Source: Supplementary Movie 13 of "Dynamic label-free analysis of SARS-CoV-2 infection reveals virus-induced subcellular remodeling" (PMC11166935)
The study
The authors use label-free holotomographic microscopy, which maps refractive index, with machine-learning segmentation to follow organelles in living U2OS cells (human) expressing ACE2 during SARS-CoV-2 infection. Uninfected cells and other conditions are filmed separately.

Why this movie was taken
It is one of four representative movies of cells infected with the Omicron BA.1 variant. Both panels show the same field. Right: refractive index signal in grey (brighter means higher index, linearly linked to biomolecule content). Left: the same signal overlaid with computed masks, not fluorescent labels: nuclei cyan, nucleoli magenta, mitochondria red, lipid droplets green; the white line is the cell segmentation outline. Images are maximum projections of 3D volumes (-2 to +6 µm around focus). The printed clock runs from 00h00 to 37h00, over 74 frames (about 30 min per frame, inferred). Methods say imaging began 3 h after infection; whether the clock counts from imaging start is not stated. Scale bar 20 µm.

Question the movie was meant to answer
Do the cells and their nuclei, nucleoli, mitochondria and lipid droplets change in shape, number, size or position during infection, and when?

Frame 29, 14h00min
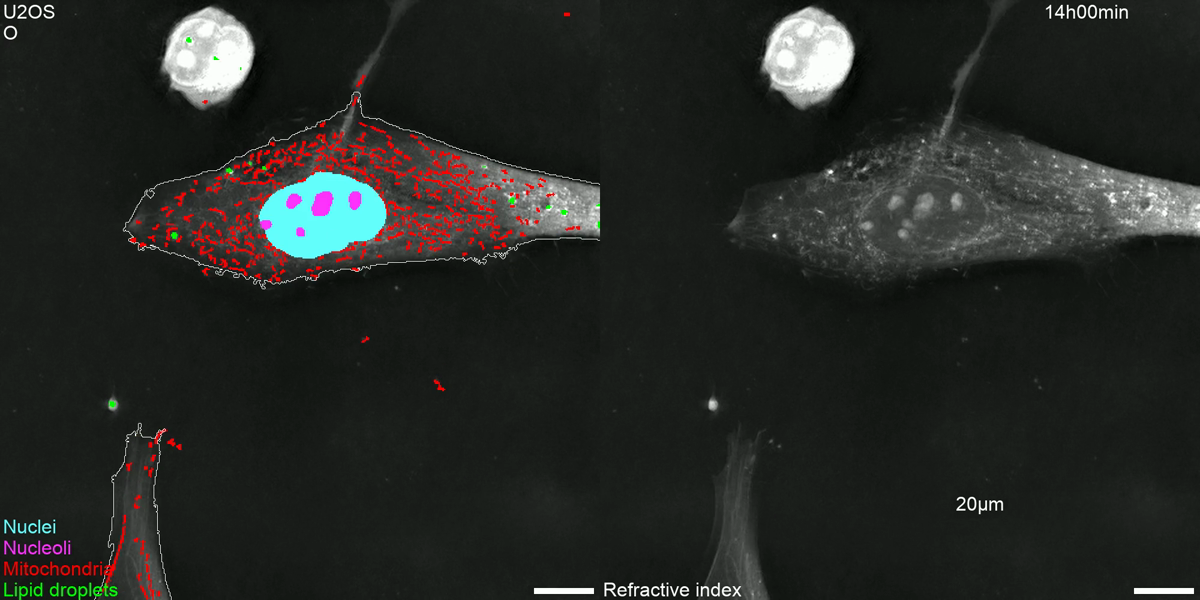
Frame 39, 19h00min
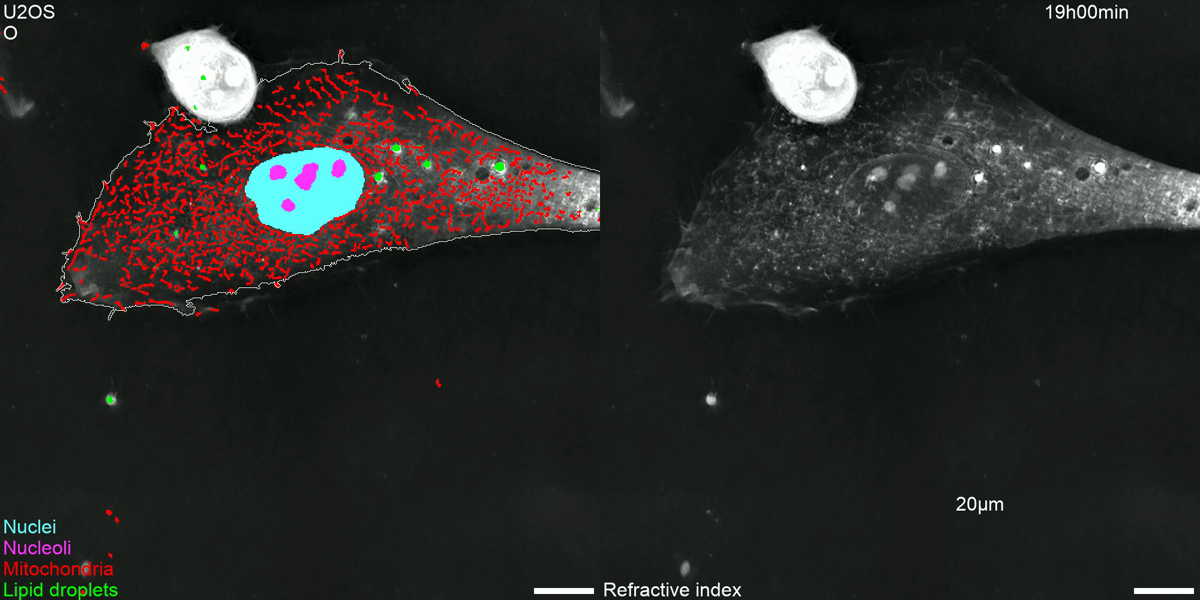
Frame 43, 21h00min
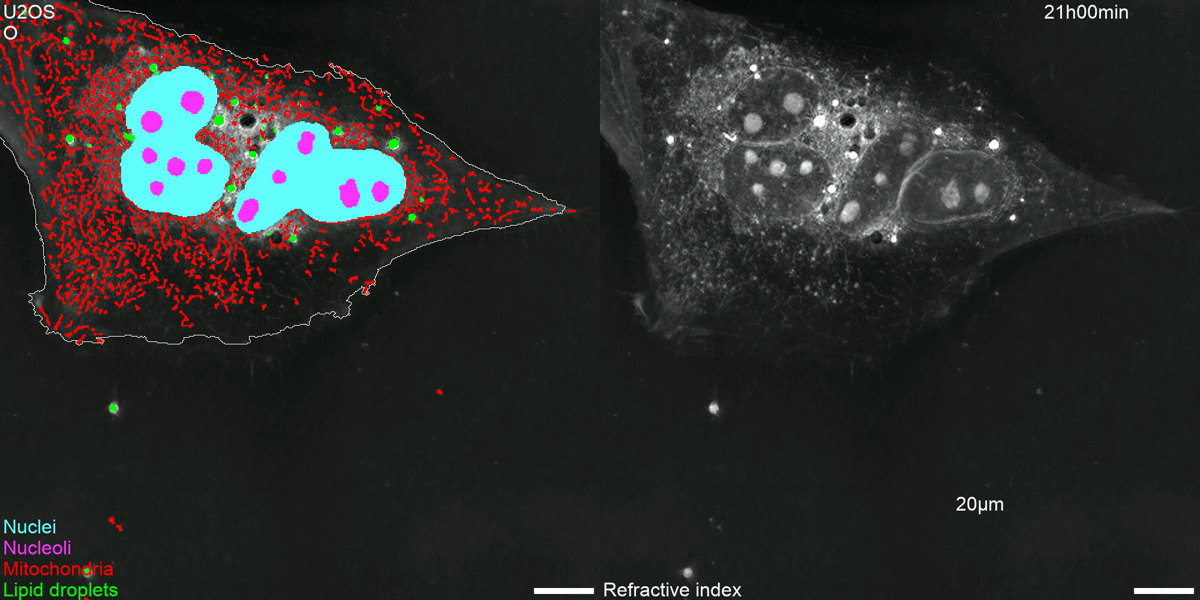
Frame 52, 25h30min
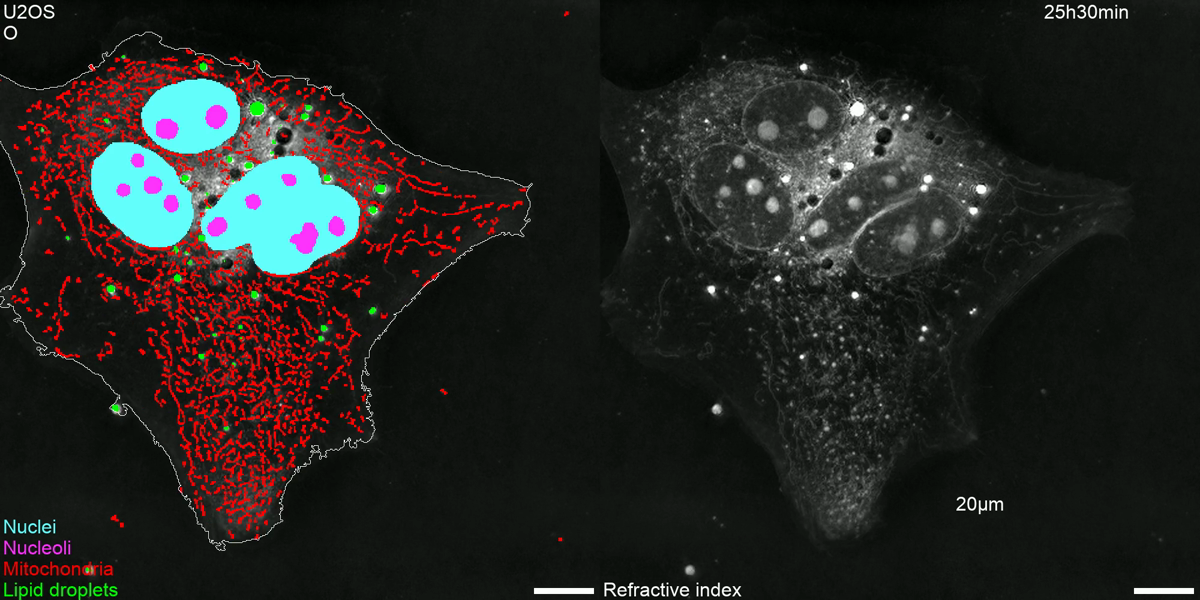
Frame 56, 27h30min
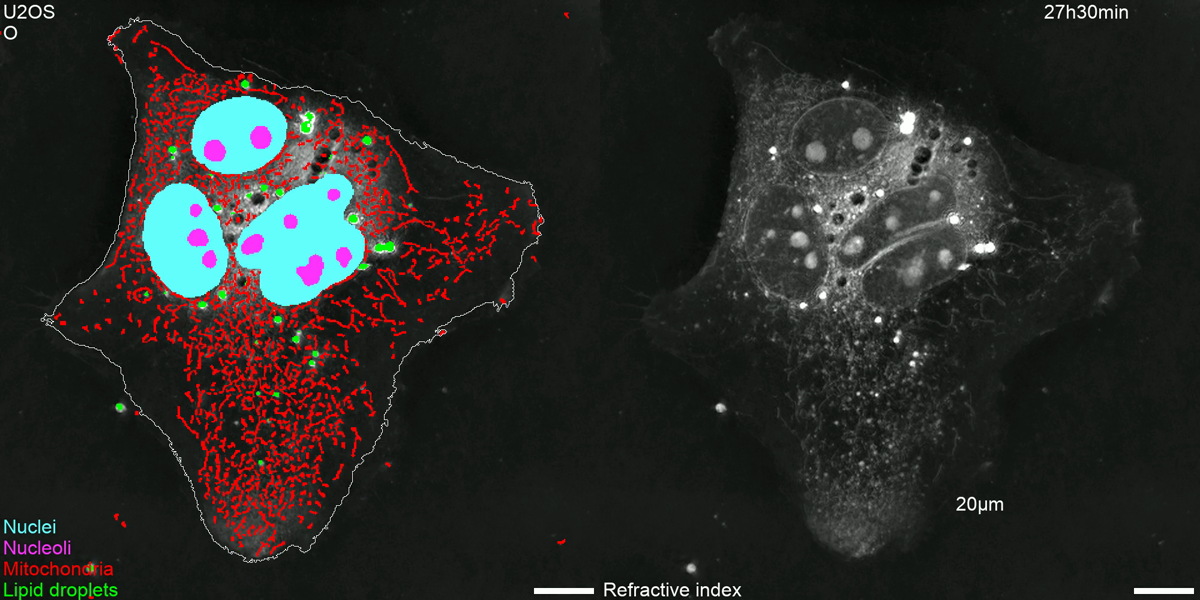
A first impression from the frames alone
Two probable fusions with different kinetics: a seam that shrinks slowly, then a dense round cell absorbed within about half an hour. Seen: the dark seam between the two flat cells is continuous until about 17h00, confined to one edge at 17h30-18h30 and gone by 19h00. The round cell still has a dense body and border at 19h30, which the notes place until 20h00. By 20h30 its nucleus, with two nucleoli, lies in shared cytoplasm with no visible border. Known: spike on the cell surface can fuse ACE2-bearing neighbours, and BA.1 is reported to be poorly fusogenic. Inference: flat, adherent partners may open a fusion zone slowly from one end, while a rounded cell with little adhesion and high cortical tension empties quickly. Geometry could then set the pace of fusion. Sliding of one cell over the other could mimic the first event, and engulfment or re-spreading could mimic the second.

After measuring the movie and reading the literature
Two probable cell fusions; shape-sets-speed idea not supported
Two flat cells and then a rounded cell probably merge in this infected field, but the only two flat-cell mergers timed in finer movies took about 12 to 36 minutes, so one slow-looking and one fast-looking event do not show that cell shape sets fusion speed.

Not tested, and needed for any firm claim: content or membrane mixing, 3D slices at the contacts, fusion block, and several events per shape. The movie gives one event of each kind.

The reader saw two merging events in a BA.1-infected field and proposed that shape sets pace: flat cells unzip slowly, a round cell empties fast.

The events are probably real. Two flat cells touch by 12h30 with a dark seam until 17h00; only an edge slit is seen at 17h30-18h00, and nothing at 19h00. My tracer does not confirm a loss at 17h30: the traced length is unchanged and the valley slightly deeper. The seam may have shifted, so its loss is dated only to 17h00-19h00. A round, dense cell present since about 08h00 touches the merged body at 19h00. By 20h30 it is gone as a separate body and its nucleus lies beside the older one with no visible border. The nuclei stay together to the end.

The contrast in speed is not established. The round cell had already become tear-shaped, grown from 6,648 to 8,459 pixels and lost most saturation between 19h00 and 20h00. Its visible change took about 1.5 h, against up to 2 h for the flat seam, sampled every 30 min.

Finer movies let me time two flat fusions, and neither was slow. At 2 min per frame (Wuhan, Movie 20) a flat cell loses its dark moat over 36 min, with slits left behind. At 12 min per frame (BA.1, Movie 16) a seam is essentially gone one to two frames later. Two events in two movies show that flat partners can fuse quickly, not that shape never matters. One hole beside a syncytium outlasted joining by about an hour, so a lingering slit is weak evidence of slow fusion.

Abrupt loss of a round body is not a fusion clock. In 4 of 6 uninfected dividing cells displayed, the dense form was gone by the next 30-min frame; two took longer. Those cells were dividing, whereas the round cell here showed nucleoli, so the control is imperfect.

In this movie the wait from contact was longer for the flat pair, which favours the reader's direction, but with one event each.

The paper reports syncytia and quick clustering of nuclei; the passages and figures I opened (3 and 7) give no fusion times or shape comparison. Labelled U2OS imaging already showed fusion minutes to much longer after contact, and pore appearance separate from widening. What remains is one anecdote: probable uptake of a long-rounded cell.

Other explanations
1) Geometry and tension set the pace (the reader's idea): about 7%. For: in this movie the contact-to-loss time is longer for the flat pair (about 4.5-6.5 h) than for the round cell (about 1.5 h), n=1 each, and the seam may have taken up to 2 h to vanish. Against: 2 of 2 timed flat fusions lost their boundary in about 12-36 min; the round cell changed over 1.5 h. Tension and adhesion were not measured.
2) Round cell only re-spreads beside, over or under the flat cell, fusing later or never: about 15% as the sole account; it very likely contributes. For: dense form lost by the next frame in 4 of 6 uninfected dividing cells and within 8-16 min in Movie 20. Against: no border round its nucleus at 20h30-21h30; nuclei stay clustered.
3) Sliding or overlap mimics the first seam loss: about 15%. For: the seam moves as cells move and the tracer keeps its length at 17h30. Against: no seam returns and nuclei converge.
4) Engulfment: about 2%; no vacuole is seen around the nucleus, which flattens with intact nucleoli.
5) Focus, display or splicing artefact: under 2%.
The rivals concern separate events and are not exclusive.

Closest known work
Nearest: PMC8104966 (opened, passages): U2OS cells with spike and ACE2, dozens of live fusions, always from synapse-like contacts, often within a few minutes of their formation but frequently after longer; actin inhibition blocks fusion; an ACE2 cell added to a pre-plated spike monolayer fuses. Same: cell type, variable waiting time, newly added cell meeting flat ones. Differs: labelled transfected cells; no shape comparison in the passages read.
PMC10507024 (opened, passages): contact, small pore, widening, complete fusion; a heparan sulfate blocker delays pore appearance but not widening. Differs: labelled; no shape comparison seen.
PMC10866063 (abstract opening only): BA.1 poorly fusogenic.
PMC11166935 (source, opened, passages).
One search on shape/tension and fusion returned no test of round versus flat partners. Left as new: only a single anecdote, a long-rounded interphase cell probably joining a syncytium.

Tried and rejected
Dark-ridge skeleton length: fires on nuclear rims, nucleoli and mitochondria, and its total rises after fusion; rejected. Valley tracing: failed its own negative control (traced fraction 0.37-0.65 after the seam is gone) and contradicts the by-eye seam loss at 17h30; reported above. Receiver cytosol brightness: 18 at 20h00, 29 at 20h30, 44 at 21h00, in the direction of mixing, but a fixed window meets a moving cell and a changing background and the right-hand body arrives too; not used. Automatic mock list contains tracking misses; only the 6 cases displayed in a check were counted, all dividing cells, so they are an imperfect control for an interphase round cell. Movie 20 moat count at the looser 0.8 threshold falls from 13,494 to 3,106 and then climbs to 12,098 by frame 249, and the 0.7 count rises from 208 to 740, as the fixed window's contents move. The untimed fusions of Movies 14 and 15 were not used for kinetics.

